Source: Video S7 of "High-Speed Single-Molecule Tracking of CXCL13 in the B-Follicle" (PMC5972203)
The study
The authors built a high-speed fluorescence microscope and tracking software to measure how single chemokine molecules move in buffer, viscous solution, collagen gel, on coated glass and in mouse lymph node sections.

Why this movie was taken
It is a purified-protein sample with no cells. A glass coverslip was coated with heparan sulfate, incubated with 10 nM human CCL19 carrying one far-red Alexa Fluor 647 dye, and washed with PBS to remove unbound chemokine. Single panel: the dye signal is shown in red on a dark, noisy background; white lines drawn over the image mark molecules followed by the tracking software. The fixed white bar at bottom right is the scale bar, 1 µm. The strip is narrow because the camera was cropped for speed; such strips were taken with 0.59 ms exposures, about 0.65 ms per frame. The printed clock runs from 0 to 49 ms, starting with the first frames after the laser was turned on; playback is slowed 100×.

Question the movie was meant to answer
How do individual labelled CCL19 spots behave on this surface, in position and in brightness, over tens of milliseconds?

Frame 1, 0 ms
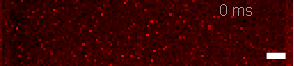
CCL19 is a small, basic chemokine that guides T cells and dendritic cells through CCR7 in lymphoid tissue. Heparan sulfate, the acidic sugar chain coating this glass, can hold chemokines by electrostatic contacts; in other work CCL19 has poor affinity for such sugars compared with CCL21, which has a long basic tail (PMC5145889), and heparin interacted with CCL21 but not CCL19 (PMC9866948). After the PBS wash, remaining CCL19 is therefore held by the coating or, quite plausibly, by bare glass.

The movie probes how firmly it is held. A small protein free in water would be expected to move roughly half a micrometre per 0.65 ms frame, so a spot that stays put over many frames implies retention. With one dye per chemokine, a lone molecule should go dark in one step, by bleaching, blinking or leaving, whereas several steps would suggest several molecules together.

No CCL19 can be recognised yet. The strip is dim, and its scattered bright points are only one or two camera pixels across, about 0.1–0.2 µm, smaller than the blur expected from a single dye, so nearly all are probably camera noise. The laser may not yet be exciting the dyes. Persistence at the same place will be the test of binding.

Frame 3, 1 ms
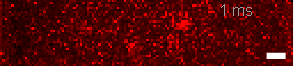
Surface-held CCL19 probably becomes visible here because its dyes are now being excited, not because new chemokine has landed. Within about two exposures the strip brightens broadly, most strongly through its middle, and multi-pixel patches emerge: a strong main one, a weaker one nearly 3 µm away, and a faint one about 5 µm away. Their near-simultaneous appearance with the rising background fits the laser coming on. Independent binding events would be staggered, and the wash removed most free chemokine. The isolated points of the first frame mostly do not persist, as expected of noise.

The strongest patch spans roughly 0.5–0.8 µm, broader than the roughly 0.35 µm of isolated held CCL19 spots in the same study's collagen movie. Several neighbouring CCL19 molecules are therefore likely, although noise and display saturation can widen a single one. No track line exists yet, so retention and molecule number remain untested.

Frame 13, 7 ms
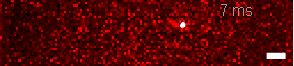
One CCL19 spot, the strong main one, is now shown to be held at the surface. It stays at the same place for about 6 ms, roughly nine exposures, and its track folds into a knot only about 0.3 µm across. Free CCL19 would be expected to wander 1–2 µm in that time. The small jitter is probably mostly localization error from few photons, although slight motion on flexible sugar chains cannot be excluded. Heparan sulfate is the likely anchor by design, but sticking to glass would look the same.

Light also spreads about 0.5 µm from the knot on the side toward the weaker spot, so the main spot is probably a small group of neighbouring molecules rather than one.

The weaker spot is tracked near 1–2 ms and again at 4 ms, then sinks toward the noise by 7 ms; bleaching, blinking, release or few photons could explain this. A further molecule, about 4 µm from the main spot, is tracked only at 3 ms. It lies about 1.2 µm from the faint 1 ms patch, so it is a different site. The main track lapses near 3 ms while its fluorescence persists, so a lost line need not mean a lost molecule.

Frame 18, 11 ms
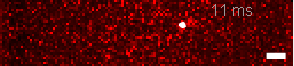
The same CCL19 spot stays bound where it was, extending its visible hold on the surface to about 10 ms. Its track keeps folding over itself, and the knot widens only from roughly 0.3 to 0.35 µm as new positions are added at its edges. That is what repeated, imprecise localization of a fixed molecule would give. Even if all the spread were real motion, the implied mobility would be below about 1 µm²/s, at least a hundredfold slower than expected for the free protein. Slow sliding along heparan sulfate, or release and rebinding within this small area, remains possible.

The spot is still emitting, because signal persists around the knot and the track still gains points. That surrounding light flickers between exposures; the part about 0.5 µm to the side, toward the weaker spot, is strong at 9 ms and weak by 11 ms, which could be a neighbouring dye dimming.

No second CCL19 spot is tracked, but brief patches elsewhere are not all noise. One at 8 ms falls where the faint patch about 5 µm away appeared at 1 ms, and one at 9 ms falls near the molecule tracked at 3 ms. Dim, retained CCL19 at those places is a good explanation.

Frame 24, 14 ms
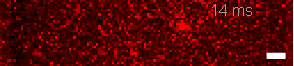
The main CCL19 spot is still bound and still emitting, even though its track line ends. The line adds its last visible positions near 12 ms and disappears after 13 ms. With it gone, fluorescence shows at the same site, weak and diffuse at first, then by 14 ms as a compact patch about 0.5–0.8 µm wide, centred within roughly 0.1 µm of the former knot. Release and replacement by another molecule at exactly this place is unlikely after the wash. More probably, a few photon-poor exposures made the software drop a molecule that never left, though a brief dye dimming would look similar. Visible retention therefore reaches about 13 ms.

The uncovered peak remains bright, so permanent bleaching of the whole spot is excluded, but noise and display saturation still hide molecule number. The weaker spot also persists, dim and untracked: it brightens clearly at 11 ms and light returns to the same place in most exposures afterwards. Its fading by 7 ms was therefore not permanent bleaching or release.

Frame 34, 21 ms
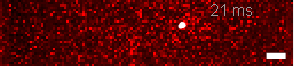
The main CCL19 spot remains held at the same site, extending its visible retention to about 20 ms. By 15 ms a fresh track begins there, supporting the view that the earlier gap was a detection failure or brief dimming rather than release. The new knot fills out from about 0.3 to 0.4 µm, with its centre still within roughly 0.1 µm of the patch seen at 14 ms. Because a new track spreads to much the same size as the old one without drifting, fixed anchoring with localization error fits better than steady sliding; rebinding within the knot is still possible.

A third, untracked patch appears about 0.9 µm from the main spot at 16 ms and recurs in most exposures to 21 ms, probably another dim, retained CCL19.

At 20 ms two other spots are briefly tracked. One is the weaker spot. The other, about 4 µm from the main spot, lies within 0.3 µm of the molecule tracked at 3 ms, so the same retained molecule probably became detectable again. Low photon counts or blinking could explain the intermittency of both. The main knot still hides its peak.

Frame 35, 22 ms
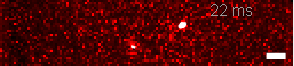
The second, weaker CCL19 spot, below and to the left of the main one, is emitting strongly enough to be tracked again. A compact patch surrounds its short track, which spans only about 0.25 µm, at the site where diffuse signal was already present at 21 ms. Its return to the same place makes a retained molecule with intermittent emission or detection more likely than a fresh arrival after the wash. Brief release and rebinding nearby cannot be excluded. The two spots lie nearly 3 µm apart, so they are separate binding sites.

The main CCL19 spot stays held, now for about 21 ms. Its knot lengthens slightly along one diagonal, to roughly 0.4 µm, but a track that accumulates imprecise positions can only grow, so one or two outlying localizations would explain this without real movement. Signal still borders the knot, but its hidden peak leaves molecule number unresolved.

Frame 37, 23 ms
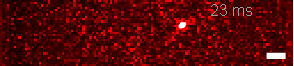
The weaker CCL19 spot drops out again within a single exposure: its track and the compact patch around it are both gone at the next exposure, and by 23 ms only scattered bright pixels lie near the site. An abrupt loss is what one dye going dark would give, but the spot was so close to the noise that this cannot be called a clean single step. Blinking, bleaching or a few photon-poor exposures would all fit. So would release, because a freed molecule would probably move about half a micrometre per exposure and blur away. Its earlier disappearance and return favour intermittent emission or detection, and another return would strengthen that.

The main CCL19 spot stays bound and emitting, now for about 22 ms. Fluorescence surrounds its knot more clearly at 23 ms, within ordinary flicker, and the knot has not grown. That fits the slight lengthening by 22 ms being localization scatter rather than the start of drift.

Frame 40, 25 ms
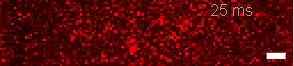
The weaker CCL19 spot starts emitting again, as expected if its molecule stayed on the surface after dropping out at 23 ms. Signal gathers at its site by 24 ms and forms a compact, still untracked patch by 25 ms, again nearly 3 µm from the main spot. This second return to the same place makes bleaching or lasting release at 23 ms unlikely and strengthens the case for intermittent emission or detection. Brief release and nearby rebinding, or a second molecule close by, remains possible.

The main spot's track ends between 24 and 25 ms, with no outward step beforehand. The uncovered site shows only weak, diffuse fluorescence, within about 0.2 µm of the knot, so the chemokine is probably still bound. The dimming is lopsided: light on the side toward the weaker spot, present around the knot at 23 ms, falls to background, while the opposite side still emits. One of several neighbouring dyes going dark would do this, whereas a general shortage of photons should dim both sides. One exposure cannot tell blinking from bleaching, or either from release of that neighbour.

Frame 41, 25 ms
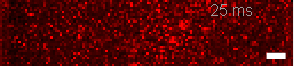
The weaker CCL19 spot dims sharply within one exposure of about 0.65 ms. The compact patch present a moment ago falls to about a third of its brightness, leaving dim, scattered signal at the site rather than darkness. Dye blinking during part of the exposure, loss of one of several dyes, or a photon count hovering near the noise could each do this. The molecule has probably not left, because faint light remains, but one exposure this close to the noise cannot settle it.

The main CCL19 spot is probably still bound. With no track covering it, fluorescence that was diffuse one exposure earlier now forms a tighter patch about 0.5 µm wide, within about 0.1–0.2 µm of the former knot. This rules against complete bleaching or release of the whole spot when its track ended. Light on the side toward the weaker spot has not come back, so one neighbouring dye may still be dark while the rest emit.

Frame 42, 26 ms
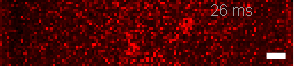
The weaker CCL19 site brightens again one exposure after dimming, so complete bleaching at 25 ms is unlikely. Signal gathers there into an irregular, untracked patch roughly 0.7 µm across, about 3 µm from the main spot. Repeated returns near one place favour a retained chemokine whose dye blinks or hovers near the detection limit. The ragged outline is broader than one dye's blur; sparse photons plus noise, motion during the exposure or a second molecule nearby could each broaden it. Other bright pixels cluster nearby.

The main CCL19 spot is still emitting within about 0.2 µm of its former knot, extending its probable retention to about 25 ms. Its patch is brighter and more compact, so most of the spot recovers. The side toward the weaker spot stays dark for a third exposure, however, and the patch sits slightly away from it. Localization error could give such a shift, but loss of light from one neighbouring dye predicts it, so a partial loss now looks more likely than a photon-poor moment.

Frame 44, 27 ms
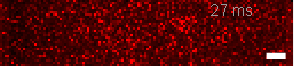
The main CCL19 spot dims but does not disappear, so the chemokine is probably still bound while its emission falls toward the noise. Its compact patch loosens over two exposures into broken, weaker signal roughly 0.8–1 µm across, still centred within about 0.2 µm of its previous position. Two dim exposures in a row could reflect a photon-poor spell, a brief dye dimming or, if several dyes were present, loss of one; similar dips recovered earlier, so this is not yet a step. Slight movement could also spread the light, but no directed shift is evident.

The weaker CCL19 spot holds its signal for one more exposure, as a tighter patch within about 0.2 µm of the last one, then drops to scattered pixels. Persistence across consecutive exposures modestly strengthens the case for a real molecule at this site. Its abrupt loss fits blinking, bleaching, release or noise-limited detection, and only another return would argue against permanent loss.

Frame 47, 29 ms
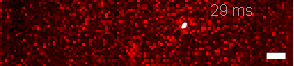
The main CCL19 spot is still bound. The dimming at 27 ms was therefore temporary for most of the spot, not permanent bleaching or release. A new track starts there by 28 ms and grows into a knot only about 0.3 µm across, within roughly 0.1–0.2 µm of the earlier positions, with fluorescence bordering it. Probable retention now reaches about 28 ms. This third restart at one place makes a fixed anchor with intermittent detection more convincing, although rebinding within the knot cannot be excluded.

The recovery is incomplete. Since 25 ms the side toward the weaker spot has averaged only about a third of its earlier brightness, and the new knot lies about 0.1 µm further from that side. A neighbouring dye lost or long dark explains both better than movement of the whole spot, so it probably holds at least two molecules.

The weaker CCL19 site also emits again, so its loss at 27 ms was probably not permanent bleaching. Weak signal appears there over three exposures, ending as an untracked patch about 0.5 by 0.8 µm. Its apparent centre shifts by about 0.5 µm between the last two exposures. Sparse photons and noise could produce this, but local movement, rebinding or a neighbouring molecule is possible.

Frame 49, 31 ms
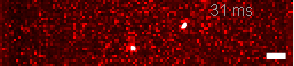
The weaker CCL19 spot is now probably held at one place, not just flickering into view. Its signal persists through this interval, and a track starts at 30 ms and gains positions by 31 ms while staying within about 0.3 µm, still nearly 3 µm from the main spot. With the signal building up before 29 ms, this is a longer return than any since the first few milliseconds, roughly 3 ms. Free CCL19 would probably have blurred or moved away. The 0.5 µm shift noted at 29 ms does not continue, so sparse photons, noise or alternation between neighbouring molecules explains it better than steady movement. Fluorescence also extends about 0.5 µm to one side of the track at 31 ms. Noise, a nearby molecule or brief motion could produce that, and rebinding remains possible.

The main CCL19 spot stays bound and emitting, now for about 30 ms. Its knot hardly grows, so slow drift remains unsupported. The side toward the weaker spot stays dim, consistent with a neighbouring dye still dark there.

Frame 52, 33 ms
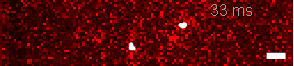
Both CCL19 spots remain held at the surface and keep emitting. For the weaker one this is now its longest unbroken track: it has run since 30 ms, and with the signal before that it has persisted for about 5 ms, strengthening the case for retention over noise or a passing molecule. Its track spreads from about 0.3 to 0.45 µm over the last exposures, toward the side where fluorescence extended at 31 ms. Scatter from few photons is the simplest reason, though a neighbouring molecule, slight motion on flexible sugar chains or rebinding could add to it.

The main spot, retained for about 32 ms, widens its knot sideways from roughly 0.3 to 0.47 µm by 32 ms, then stops. It widens toward the weaker spot, and some light returns on that side in the same exposures. A neighbouring dye briefly emitting again would pull the fitted position that way, so blinking of that neighbour is possible, and it cannot be called bleached.

A small untracked patch about 0.9 µm from the main spot at 33 ms lies where the third patch recurred between 16 and 21 ms, so a third retained CCL19 is more likely than noise.

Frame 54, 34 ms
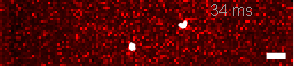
Both CCL19 spots remain held, but the main one gives a hint of a small one-sided shift. Its fluorescence is brightest along the knot's edge away from the weaker spot for two exposures, and its track adds positions on that side, reaching about 0.1 µm further. Because light and track agree, a slight move on a flexible sugar chain, or rebinding nearby, is possible. However, the spot's glow already extended to that side in earlier exposures, so a neighbouring molecule there could pull the fitted position outward without any movement. By 34 ms signal also borders the knot on another side, so scatter from few photons remains a simple reading. Either way, the displacement is far smaller than free CCL19 would be expected to show, and retention now reaches about 33 ms.

The weaker spot's knot fills in with almost no spread, so its earlier widening was probably localization scatter rather than drift. It has now persisted for about 6 ms.

The third molecule dims into the noise one exposure later. Because light has recurred at its site since 16 ms, intermittent emission or detection of a retained molecule explains this better than a brief visitor.

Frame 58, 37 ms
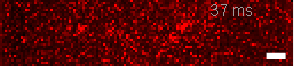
The main CCL19 spot remains bound and emitting, with probable retention now about 36 ms. Its track stops gaining positions, then ends between 35 and 36 ms. The uncovered fluorescence first forms a ragged diagonal patch and by 37 ms a tighter one, roughly 0.5 by 0.8 µm, centred within about 0.1 µm of the former knot. The one-sided shift suggested at 34 ms does not continue, so scatter from few photons or an unequal contribution from neighbours is the better reading. Loss of the line is again a detection failure, not release. The side toward the weaker spot is dim again, as it has mostly been since 25 ms, which supports partial dye loss within a spot that is otherwise still held.

The weaker CCL19 spot loses its track after 34 ms, ending its longest hold. Weak signal persists at its site until about 36 ms, then is no longer distinct, so dimming or marginal detection fits better than one clean dye loss; bleaching or release remains possible.

The third patch, about 0.9 µm from the main spot, returns at 35 ms and more compactly at 37 ms. A patch about 5 µm away at 37 ms falls where faint light appeared at 1 and 8 ms. Both are probably dim, retained CCL19 becoming briefly detectable.

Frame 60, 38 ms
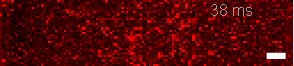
The far CCL19, a little over 5 µm from the main spot, becomes bright enough to be tracked for the first time. Its compact patch at 37 ms gains a two-position track spanning about 0.4 µm one exposure later, and the track is gone at 38 ms. A step that size is close to what free CCL19 might cover per exposure, but the molecule probably did not leave: light stays at the track's starting end, and dim signal remains there at 38 ms. One badly placed position from few photons is the better reading, and faint light at this site since 1 ms points to a retained molecule that only sometimes clears the detection limit.

The main CCL19 spot is probably still bound, to about 37 ms: a short track of about 0.2 µm restarts at its site, then drops out as the signal thins. Similar dips recovered before, so this is not yet the end of the spot.

Near the weaker spot, signal gathers again as an untracked patch, about 0.4 µm from its position at 34 ms. A neighbouring molecule, a small move or localization error could explain the offset. Signal 0.9 µm from the main spot recurs over three exposures, strengthening the case for another retained molecule there.

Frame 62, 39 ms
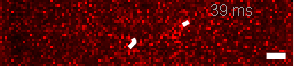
Both CCL19 spots are probably still held at their sites, so the main spot's dip at 38 ms was another recoverable dimming rather than loss of the spot. Its signal stays broken for one more exposure, then a new two-position track, about 0.3 µm long, starts within roughly 0.2 µm of the old site. Probable retention now reaches about 38 ms.

The weaker spot is tracked again after its patch at 38 ms. Its first two positions lie close together but about 0.35 µm from where it was held at 34 ms. The latest then jumps roughly 0.4 µm and lands back at that usual place. A molecule leaving the surface would have no reason to step exactly onto its old site, so departure is unlikely. Light here has been drawn out over about 0.9 µm since the first milliseconds, while an isolated dye spans about 0.35 µm, so two neighbouring CCL19 molecules detected alternately is a good explanation. Poor localization, or hopping between nearby sugar chains, remains possible.

Untracked signal about 0.9 µm from the main spot persists raggedly through all three exposures, further strengthening the case for a third retained molecule.

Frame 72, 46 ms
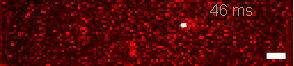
The main CCL19 spot is probably still held, now for about 45 ms. Its track is gone by 40 ms and its signal thins, but a broad patch re-forms by 42 ms, tightens at 44 ms and gains a new track. That track spans only about 0.35 µm at 46 ms, within about 0.2 µm of the 39 ms position, so intermittent emission or detection still fits better than release, although rebinding remains possible. The side toward the weaker spot remains dimmer than in the first 24 ms, while the rest of the spot keeps its light.

The weaker spot loses its track by 40 ms, yet a short one returns at 42 ms at the offset place first tracked at 38 ms. At 45 ms another short track lies at the usual 34 ms place, about 0.4 µm away. Return to each of two fixed places favours two neighbouring retained molecules taking turns above the detection limit; hopping of one molecule between two anchors would look similar, and poor localization contributes.

Untracked signal about 1 µm from the main spot recurs at nearly one place through most of the interval, to about 45 ms, strengthening the case for a third retained molecule.

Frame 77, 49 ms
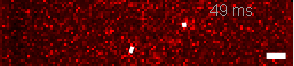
Both CCL19 spots are still on the surface as the movie ends, so neither was wholly bleached or released within 49 ms. The main spot's track stops growing at about 0.4 µm, then drops out for one exposure at 48 ms. Diffuse fluorescence remains at the site, and a new track starts within about 0.1 µm of the old one by 49 ms. Probable retention reaches about 48 ms, again with brief dimming or missed detection rather than departure. Its side toward the weaker spot ends the movie dim, so part of this group of molecules has probably bleached, entered a long dark state or left.

The weaker spot, about 3 µm away, emits faintly until a track restarts at 48 ms and spans about 0.4 µm. It lies within roughly 0.2 µm of the 45 ms track, favouring held molecules over continued wandering; an earlier small move or rebinding remains possible.

Untracked signal about 1 µm from the main spot recurs at 47 and 48 ms, at the same place where it has returned since 16 ms, which supports a third retained molecule. Without an uncoated control, heparan sulfate binding cannot be separated from sticking to glass.

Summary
CCL19 is a small, basic chemokine that a heparan sulfate coating might hold by electrostatic attraction, although in other work its affinity for such sugars is poor (PMC5145889). Free in water it should move roughly half a micrometre per exposure, so a spot that stays put has been retained. Spots became visible at about 1 ms, as the laser came on. The main spot stayed within roughly 0.2 µm until 49 ms, while free protein would have wandered several micrometres. Its track lapsed near 3, 14, 25, 36, 38, 40 and 48 ms but restarted at the same site each time, so missed detection or brief dimming fits better than release. From about 24 ms, one side of it lost most of its light. A weaker spot nearly 3 µm away flickered repeatedly, held its longest track from 30 to 34 ms, and was tracked again at the end. Three dimmer sites, about 1, 4 and 5 µm from the main spot, lit up repeatedly at fixed places through the movie.

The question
Position is answered well. The 21, 34 and 49 ms frames place the main track within about 0.15 µm, so this CCL19 was immobile within the measurement error, and the pattern of bright sites in the first half of the movie reappears in the second. The same comparison finds no lasting pattern for free albumin in buffer, and a similar lasting one for CXCL13 on heparan sulfate. Brightness is partly answered. Spots fluctuate and recover within milliseconds, and none goes wholly dark. The main spot is wider than a single dye (about 0.6 against 0.35 µm), and light on the side toward the weaker spot falls to roughly a third after about 24 ms while the opposite side keeps its light. It is therefore probably several molecules, one of which bleached, went into a long dark state or left. Its change is not a clean step, because dips came earlier and some light returned near 31–33 ms. Without an uncoated control, the anchor is not identified.

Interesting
First, the main spot dims on one side only. Laser fluctuation or defocus would dim both sides, so a neighbouring dye going dark is the best reading, with fairly good confidence. Its track centre also moves about 0.1 µm away from the dim side, which could be mistaken for motion. Repeating at several laser powers would separate bleaching from release.

Second, the weaker spot's tracks alternate between two places about 0.4 µm apart between 38 and 45 ms, and its light is drawn out over about 0.9 µm throughout. Two neighbouring molecules taking turns above the detection limit is favoured, with moderate confidence; one molecule hopping between sugar chains is less likely. Covalently fixed CCL19 would give the true localization error.

Third, at least five sites retain CCL19 in this small strip, more than the tracks show at any moment, so tracking alone undercounts the dim ones. CCL19's weak affinity for such sugars makes sticking to glass a serious alternative. Counting sites with and without heparinase, on bare glass, and against CCL21 would test this.

